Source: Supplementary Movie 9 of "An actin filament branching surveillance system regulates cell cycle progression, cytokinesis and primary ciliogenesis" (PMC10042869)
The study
The authors use siRNA, drugs and peptides to test what OFD1, a protein of centrioles and centriolar satellites, does to the actin cytoskeleton, the cell cycle, cell division and cilia in cultured human cells, both non-transformed and transformed.

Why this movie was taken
It is the OFD1-depleted half of a pair; the other movie shows the same cells with control siRNA. The cells are RPE1/TAg, human hTERT-RPE1 cells stably transformed with SV40 T antigen, transfected with siRNA against OFD1. Green is GFP-tubulin (microtubules); red is RFP-LifeAct (F-actin). One panel, both colours overlaid, live laser scanning confocal microscopy with a 20x or 40x objective. The methods give one image every 5 min; the 64 frames carry a printed clock from 0 to 315 min. Scale bar 25 µm (printed as "25 µM"). The time between transfection and filming is not stated for this movie.

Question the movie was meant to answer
How are microtubules and F-actin arranged over time in transformed cells treated with OFD1 siRNA, and what becomes of cells that enter mitosis?

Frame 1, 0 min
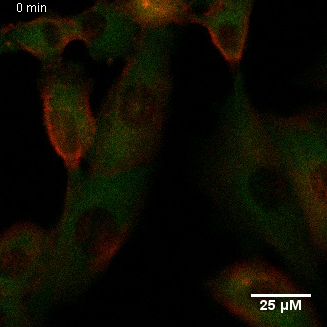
These are human epithelial cells whose shape and division depend on two polymer systems. Microtubules, largely organised from the centrosome in interphase, support transport and polarity and are rebuilt into a spindle at mitosis. F-actin forms the cortex, protrusions and stress fibres, then stiffens the rounding mitotic cell and builds the cytokinetic ring. OFD1 sits at the distal ends of centrioles and in the surrounding satellites, so its loss could disturb either system. SV40 T antigen disables p53 and Rb, which lets damaged cells keep cycling and may expose faults in division itself.

At the start every clearly seen cell appears to be in interphase: nuclei stand out as ovals that exclude GFP-tubulin, and no spindle is visible. Tubulin fills the cytoplasm as a haze, with individual microtubules unresolved in this noisy image. LifeAct is mostly cortical, strongest along the margins of narrow, tapering cells, while their broad, flat neighbours have little and show no clear stress fibres. The tapering cells are probably thicker and more contracted. One bright cell at the top edge could be thick or rounding up, but its stage is unclear. Whether this actin pattern reflects OFD1 loss needs the control movie.

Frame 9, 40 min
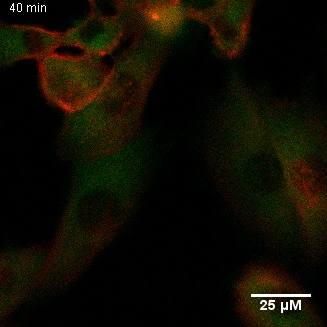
The actin-rich tapering cell on the left is migrating, and it pulls in its rear. Over about 15 min its tail is drawn out to a thin thread, which is gone by 25 min. The cell body shortens in the same period, and its rear moves roughly 14 µm between 15 and 25 min, then almost stops. LifeAct concentrates into a cap at the blunt rear just after release, then evens out along the cortex as the cell broadens against its neighbours. The likely cause is myosin-driven contraction of the rear cortex overcoming the last adhesions, though neither myosin nor adhesions are labelled.

The tapering cell at the upper right also loses its pointed tail by 35–40 min, so retraction is not unique to one cell. The first cell's brief rounding is unlikely to be mitotic, because it becomes angular again within 10 min and shows no spindle. The bright cell at the top edge remains unstaged. Contractility and motility clearly persist after OFD1 siRNA, but only the control can show whether they are altered.

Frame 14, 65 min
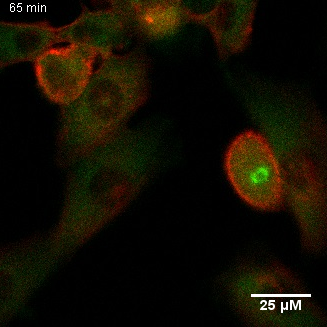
The broad, flat cell on the right enters mitosis and rebuilds both of its polymer systems within about 15 min. At 50 min it is still spread, with a nucleus that excludes tubulin. By 55 min it is drawing in its margins while the nucleus remains dark, so rounding begins before the nuclear barrier is lost. At 60 min tubulin fills the nuclear region, implying envelope breakdown between those two frames, and two bright tubulin foci sit about 9 µm apart on opposite sides of it. These are probably separated centrosomes nucleating asters. By 65 min microtubules form a compact, hollow figure about 6 by 9 µm, brightest at two opposite ends and off-centre near the neighbouring cell, while LifeAct outlines a continuous cortex. Rounding also turns the membrane more vertical, which exaggerates that rim.

The hollow figure is probably a young bipolar spindle around tubulin-free chromosomes; the two foci argue against a monopolar one. OFD1 siRNA has therefore not blocked mitotic entry, pole separation or early microtubule assembly in this cell.

The actin-rich cell on the left also contracts and rounds, with cortical LifeAct patches at 60 min, but it shows no spindle, so its stage is uncertain.

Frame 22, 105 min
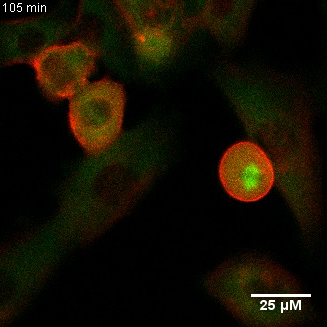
The cell on the right builds a bipolar spindle but does not start anaphase. Its hollow tubulin figure becomes a mass of about 7 by 11.5 µm, and from 95 min two bright lobes, roughly 5.5 µm apart, flank a dimmer band. That is the arrangement expected of a spindle around aligned chromosomes, though chromosomes are unlabelled. Its length hardly changes from 95 to 105 min, while the cell finishes rounding and LifeAct tightens into a thin, even cortical rim. About 45 min have passed since envelope breakdown. RPE1 mitosis normally lasts about 30 min from rounding to division (PMC4946878), and the dividing cell in the paired control movie reaches furrowing in about 25–30 min. Incomplete chromosome attachment may be keeping the spindle checkpoint active, but light damage could also delay the cell.

The flat cell touching the actin-rich one on the left is probably entering mitosis too. One tubulin focus stays over its nucleus until 100 min, probably its centrosomes; the control cell shows a similar focus just before its spindle forms. It pulls in its margins after 90 min, and by 105 min LifeAct strengthens along its cortex and the nucleus excludes tubulin less sharply, so the nuclear barrier may be starting to fail.

The actin-rich cell itself keeps a tubulin-poor nucleus and an irregular cortex, which favours interphase contraction over mitotic rounding.

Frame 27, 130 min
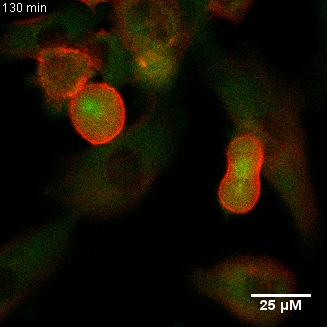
The cell on the right leaves its metaphase-like state and starts to divide, so its spindle checkpoint has probably been satisfied. Its two-lobed spindle, steady at about 11.5 µm since 95 min, reaches about 13 µm at 120 min, 17 µm at 125 min and 22 µm at 130 min. This elongation places anaphase onset at about 120–125 min, roughly an hour after envelope breakdown. At 130 min the cell is about 32 µm long and has a shallow waist, where RhoA-driven actomyosin is probably constricting it across the spindle midzone. LifeAct is strong along both flanks and around both poles, not confined to a narrow ring. Delayed anaphase is therefore possible here after OFD1 siRNA, but segregation accuracy is not visible.

The flat cell on the left does enter mitosis: tubulin floods its nuclear region between 105 and 110 min and condenses by 115 min into a compact focus about 5 by 7 µm. A dimmer spot lies beside it at 115–120 min, but no second pole separates, and by 130 min a single focus remains about 4 µm off-centre, near the actin-rich neighbour. The cell's tapered end stays drawn out until 125 min, then rounds up. The actin-rich neighbour still shows no spindle.

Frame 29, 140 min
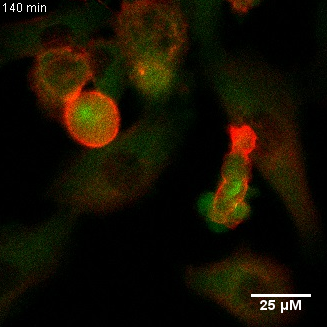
The dividing cell on the right furrows, then loses control of its cortex. By 135 min the waist has closed to roughly 4–5 µm around a dense tubulin bundle, probably the compacted spindle midzone. Blebs cover the upper daughter; the lower one keeps a smooth LifeAct rim, but tubulin-filled blebs without LifeAct already protrude beyond its pole and beside the neck. By 140 min the upper daughter has collapsed into a LifeAct-dense cap about 11 µm wide, and larger LifeAct-poor blebs swell from the lower one.

Excess contraction at the upper pole has probably driven cytoplasm through the still-open bridge; the blebs are membrane not yet lined by actin. In other human cells astral microtubules help to clear actin from the anaphase poles, and limited blebbing there relieves pressure (PMC8065111), so a pole that becomes LifeAct-dense is abnormal. The midzone bundle now lies inside the lower part, and a LifeAct-lined waist about 10 µm wide is visible, so the furrow may be slipping or regressing, although a large bleb over the neck would look similar in one optical plane.

The left mitotic cell remains round with a single tubulin focus and no anaphase, about 30 min after envelope breakdown.

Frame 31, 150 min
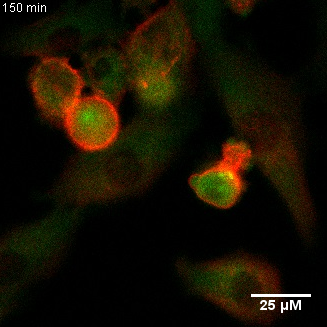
The dividing cell on the right now pumps its cytoplasm back and forth between its two halves. The LifeAct-dense, shrunken lobe is the upper one at 140 min, but at 145 min the lower end is a cap about 9 µm wide while the upper part has swollen with tubulin. By 150 min the upper lobe is again small and actin-rich, and the lower one is about 22 µm across. The contraction noted earlier is therefore not a fixed fault of the upper daughter. Probably each pole's actomyosin squeezes cytoplasm through the open neck until the swollen pole rebuilds its cortex and contracts in turn. Similar oscillations occur in other cells when polar and furrow tension are unbalanced; 5 min sampling could miss extra cycles. The tubulin bundle has lost its axial form, and a broad neck remains, so cytokinesis is unstable but not yet failed.

The left mitotic cell remains round, without anaphase about 40 min after envelope breakdown.

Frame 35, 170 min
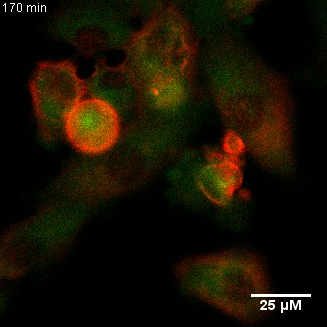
The dividing cell on the right stops pumping cytoplasm between its halves, and part of it probably begins to spread. The upper lobe never refills. Instead it shrinks to a ball about 8–9 µm wide with its own LifeAct rim, which looks nearly pinched off by 170 min. Meanwhile the larger part contracts and gathers LifeAct near the neck, and small actin-rich blebs bud from it. From 160 min, faint tubulin-containing, LifeAct-poor material extends roughly 10–13 µm beyond it and enlarges through 170 min. Blebs usually gain an actin cortex and retract within a minute or two, so thin material that persists and grows over three frames fits early respreading better, though detached membrane blisters cannot be excluded. No pair of comparable daughters is visible, so division has probably failed or become extremely unequal.

Its flat neighbour retracts a long tail, moving about 18 µm between 160 and 165 min, and LifeAct then strengthens at its rear, so rear contractility is seen in another cell.

The left mitotic cell remains round with one tubulin focus and no anaphase, now about an hour after envelope breakdown.

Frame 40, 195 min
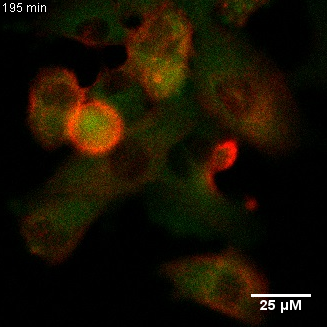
The dividing cell on the right survives its disrupted cytokinesis and leaves mitosis, flattening back onto the substrate. Thin tubulin-containing cytoplasm spreads into a broad sheet by 175 min, while the contracted, actin-rimmed part seen at 170 min fades into it. From about 185 min a tubulin-poor oval roughly 10 µm wide becomes visible in the sheet. It is probably a re-formed nucleus, although a gap between cells is possible.

Respreading is incomplete. The upper ball merges with the neck region into a LifeAct-dense lobe about 8 by 14 µm, still joined to the sheet by a curved, actin-rich edge. The lobe could be the unresolved second half of a failed division or a tiny daughter that has not spread. A separate actin-rich fragment also persists nearby.

The left mitotic cell stays round without anaphase nearly 90 min after envelope breakdown. Its tubulin still forms one focus, at about twice the cytoplasmic level compared with nearly three times at 115 min, and no second pole appears. A monopolar or collapsed spindle would look like this, as would a bipolar one seen end-on or drifting out of focus. The slightly lower contrast at 195 min is too small to read as a change of state.

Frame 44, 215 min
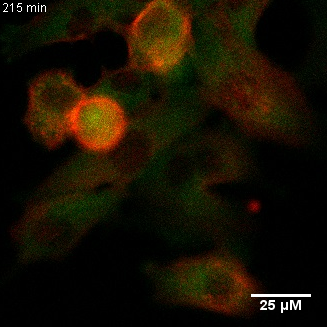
The dividing cell on the right completes its exit from mitosis by relaxing the cortex of its last contracted lobe and respreading it. The lobe loses much of its LifeAct by 200–205 min, flattens, and by 215 min is a thin sheet of roughly 20 µm. RhoA-driven contractility has probably fallen, allowing adhesions to re-form. A LifeAct-lined notch still separates the two halves, but no complete boundary is visible. Two tubulin-poor areas near the junction could be two nuclei, which would fit a binucleate cell after failed cytokinesis, but closely apposed daughters are also possible without a DNA or membrane marker. The small actin-rich fragment does not rejoin.

The left mitotic cell remains round without anaphase, about 105 min after envelope breakdown, so its delay already exceeds the first cell's. Its single tubulin focus now lies within about 1–2 µm of the cell centre, so the earlier offset was not lasting.

The upper actin-rich cell withdraws its lower end by about 10 µm between 195 and 210 min, rounds, and strengthens its LifeAct rim by about half. A tubulin-poor nucleus remains visible and no spindle forms, so this is interphase retraction.

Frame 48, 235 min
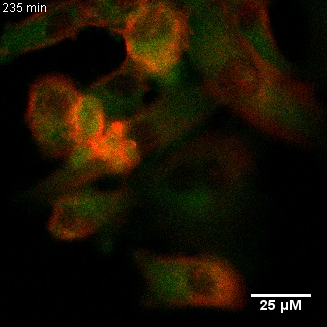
The left mitotic cell finally leaves its prolonged arrest and attempts to divide, nearly two hours after envelope breakdown. It is round at 220 min, slightly elongated at 225 min and about 27 µm long with an off-centre waist at 230 min. Its tubulin focus broadens and disperses over the same frames, without first becoming two poles. By 235 min one lobe is a smooth, tubulin-filled oval, while the other is crumpled, LifeAct-dense and blebbing; a LifeAct-poor, tubulin-containing bulge lies near the neck. Strong, unequal cortical contraction therefore recurs in a second mitotic cell, probably forcing cytoplasm through the open neck. True anaphase and checkpoint slippage with cortical contraction both remain possible; the lack of any visible two-pole stage makes slippage the more likely guess.

The earlier divider stays flat, and its small actin-rich fragment leaves the imaged plane by 220 min. Its LifeAct-lined notch disappears by 230 min, and two tubulin-poor ovals remain side by side without a visible boundary, sharing one tubulin-rich zone beside them. This strengthens the binucleate reading.

The lower-left flat cell retracts its tail by about 16 µm, with LifeAct gathering at the rear, while keeping its nucleus: interphase contraction.

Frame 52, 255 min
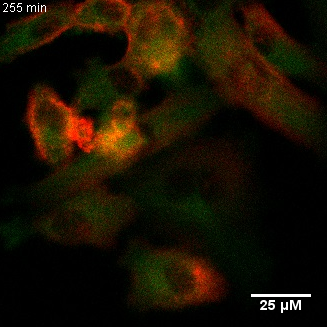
The left mitotic cell reverses its contraction: the smooth lobe seen at 235 min collapses by 240 min into a LifeAct-dense ball about 10 µm wide, while tubulin-containing blebs swell from the crumpled lobe. As in the first divider, cytoplasm is probably squeezed through an open neck, which makes unstable polar cortex a repeated feature of these two divisions. There is only one clear reversal. From 245 min the ball stays contracted while the larger lobe loses LifeAct and relaxes with a few blebs. By 250 min only a thin connection, if any, joins them. Very unequal cytokinesis is possible, but so is a temporarily shrunken lobe, since the first cell's respread. No two-pole spindle is resolved, so anaphase and slippage remain open.

The upper rounded cell keeps its position and its LifeAct rim and forms no spindle, favouring a sustained interphase contraction. The lower-left cell relaxes and respreads. The bottom cell advances its rear about 7 µm, concentrating LifeAct behind its nucleus.

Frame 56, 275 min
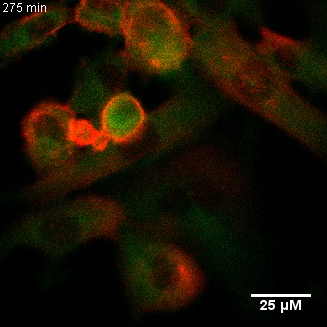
The left mitotic cell raises its cortical tension again, so its relaxation at 245–255 min was temporary. Its larger part bulges into LifeAct-rimmed lobes by 265 min, meaning the blebs have built a cortex. Between 265 and 275 min two of them merge into one smooth, tubulin-filled sphere about 18 µm across, with an even LifeAct rim. A third lobe shrinks to an actin-dense remnant about 6–7 µm wide, probably by squeezing its contents into the sphere through an open neck, though a focus shift could exaggerate the change.

The older LifeAct-dense ball has not refilled, favouring very unequal division or an isolated fragment. The sphere shows no spindle. By 275 min, however, an eccentric area about 7 µm wide holds only about half the surrounding tubulin, and it is already faint at 270 min. It is probably a nucleus beginning to re-form while the cortex is still contractile, although a vacuole would look similar. Mitotic exit, by slippage or after anaphase, therefore fits better than continued arrest; the first divider was already respreading about 50 min after anaphase onset.

That cell stays flat. The bottom and upper-right cells each advance their LifeAct-rich rear about 10 µm, so interphase migration continues.

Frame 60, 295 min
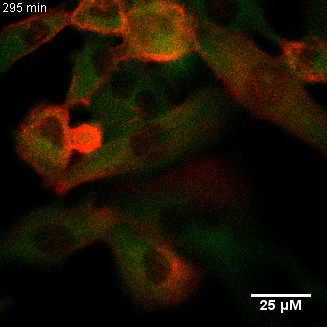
The left mitotic cell leaves mitosis: its larger part relaxes its cortex and respreads. At 280 min the sphere has become angular and a tubulin-poor area is already clear inside it, so the nucleus probably re-forms before the cell flattens. The cell then loses its continuous LifeAct rim and becomes a thin, tubulin-containing sheet by 285 min, about 55 min after it began to elongate. Falling RhoA activity and renewed adhesion probably drive this, as suggested for the first divider.

Two rounded, tubulin-poor areas, roughly 8–10 µm wide, are separate from 285 min and sharpen by 295 min. A third dark patch beside them at 285–290 min lies outside the remaining LifeAct edge and is probably a gap between cells. The two are probably re-formed nuclei, which would fit slippage or failed cytokinesis, but vacuoles cannot be excluded without a DNA marker.

The LifeAct-dense ball does not respread. The small remnant joins or is drawn against it by 280 min, leaving a persistent contracted fragment about 13 µm wide.

The upper rounded cell retracts its lower edge roughly 10 µm between 290 and 295 min, and LifeAct there more than doubles, without a spindle: interphase contraction.

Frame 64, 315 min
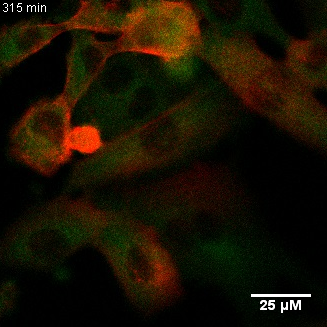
The left mitotic cell settles back into a flat, interphase-like state. Its sheet spreads into the gap beside the LifeAct-dense ball by about 300 min, without restoring a strong cortical rim. Two tubulin-poor ovals, each roughly 10 µm wide, grow clearer and remain side by side without a visible boundary. They are probably nuclei in a binucleate or slipped cell, though this is unproven without DNA or membrane markers. The ball stays contracted and about 13 µm wide, so it is probably an isolated fragment or failed daughter, whose viability is unknown.

The first divider behaves as one polarised cell: its paired ovals still move together, with one tubulin-rich zone ahead of them and LifeAct-rich cytoplasm behind. Two daughters would be expected to polarise separately.

The upper rounded cell holds its lower edge in place with a strong LifeAct rim and still forms no spindle. The bottom cell advances its LifeAct-rich rear by about 7–8 µm.

Both mitotic cells followed here after OFD1 siRNA therefore show long delays, unstable cortices and no clear pair of equal daughters. In the paired control movie the one dividing cell furrows about 25–30 min after envelope breakdown and gives two similar daughters without blebbing. The contrast fits a role for OFD1, but so few cells cannot establish it.

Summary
Dividing cells coordinate a microtubule spindle, which segregates chromosomes and positions the furrow, with an actomyosin cortex that rounds the cell and cuts it. Two OFD1 siRNA-treated cells completed this cycle badly. The first lost its nuclear barrier at 55–60 min, separated two tubulin foci at once, and held a two-lobed, bipolar spindle about 11.5 µm long from 95 min, yet elongated only at 120–125 min. Its furrow narrowed by 135 min, but its two halves then alternately contracted and swelled (140–150 min), probably by squeezing cytoplasm through an open neck. It respread from 160–175 min and was flat by about 215 min with two tubulin-poor ovals, probably nuclei. The second lost its nuclear barrier at 105–110 min and stayed round until about 225 min with a single tubulin focus. It contracted unequally, reversed once at 240 min, began to re-form a nucleus by about 275 min, and respread from 285 min, also with two probable nuclei, leaving a LifeAct-dense ball. Meanwhile, interphase cells kept migrating and retracting their rears, so basic contractility persisted.

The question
The movie answers partly. In interphase, tubulin is a cytoplasmic haze around nuclei and LifeAct is mainly cortical, often enriched at cell rears, without clear stress fibres (0, 255, 315 min); individual microtubules are unresolved. In mitosis, tubulin gathers into a short bipolar spindle in one cell (105 min) and one focus in the other (130, 170 min), inside a continuous LifeAct rim. Both were delayed, by about one and two hours, then blebbed and contracted unequally. Neither produced two clear equal daughters. The first cell's paired ovals later travel together by roughly 20 µm behind one tubulin-rich zone (235–315 min), as in a single binucleate cell; the second is probably binucleate too. In the paired control movie one cell furrows about 25–30 min after envelope breakdown and gives two similar, unblebbed daughters; the paper's phase-contrast movie of OFD1-depleted cells ends with a nuclear image containing side-by-side pairs. These support, but do not prove, an OFD1 effect: few cells are shown, with no rescue. Chromosome segregation, true anaphase in the second cell and nuclear number here remain unproven.

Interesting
First, the dividing cells shift cytoplasm between their halves. This could mean that polar contractility escapes spindle control or that the furrow is poorly anchored. In other human cells astral microtubules help to clear polar actin, and keeping it there produces multinucleated cells (PMC8065111), so weak asters are one candidate. The shape reversals are clear in the first cell, but the mechanism is uncertain. Imaging myosin, RhoA, anillin and astral microtubules every 10–20 s, with partial ROCK inhibition and siRNA-resistant OFD1 rescue, would test it.

Second, the two cells seem to fail at different steps: one makes a bipolar spindle and then a faulty cytokinesis, while the other keeps one tubulin focus for about 110 min (115–225 min). RPE1 cells without centrosomes also slow to about 100 min in mitosis, from about 30 min (PMC4946878). A monopolar spindle from unseparated or missing centrosomes is possible, but an end-on or out-of-focus bipolar spindle would look similar; confidence is low. Three-dimensional imaging with centrosome and DNA markers would test this.

Third, the ball left by the second cell stays LifeAct-dense from 240 to 315 min and never respreads. It could be an anucleate fragment, a failed daughter or a dying body; I am unsure which. DNA and membrane dyes with annexin V would distinguish these.

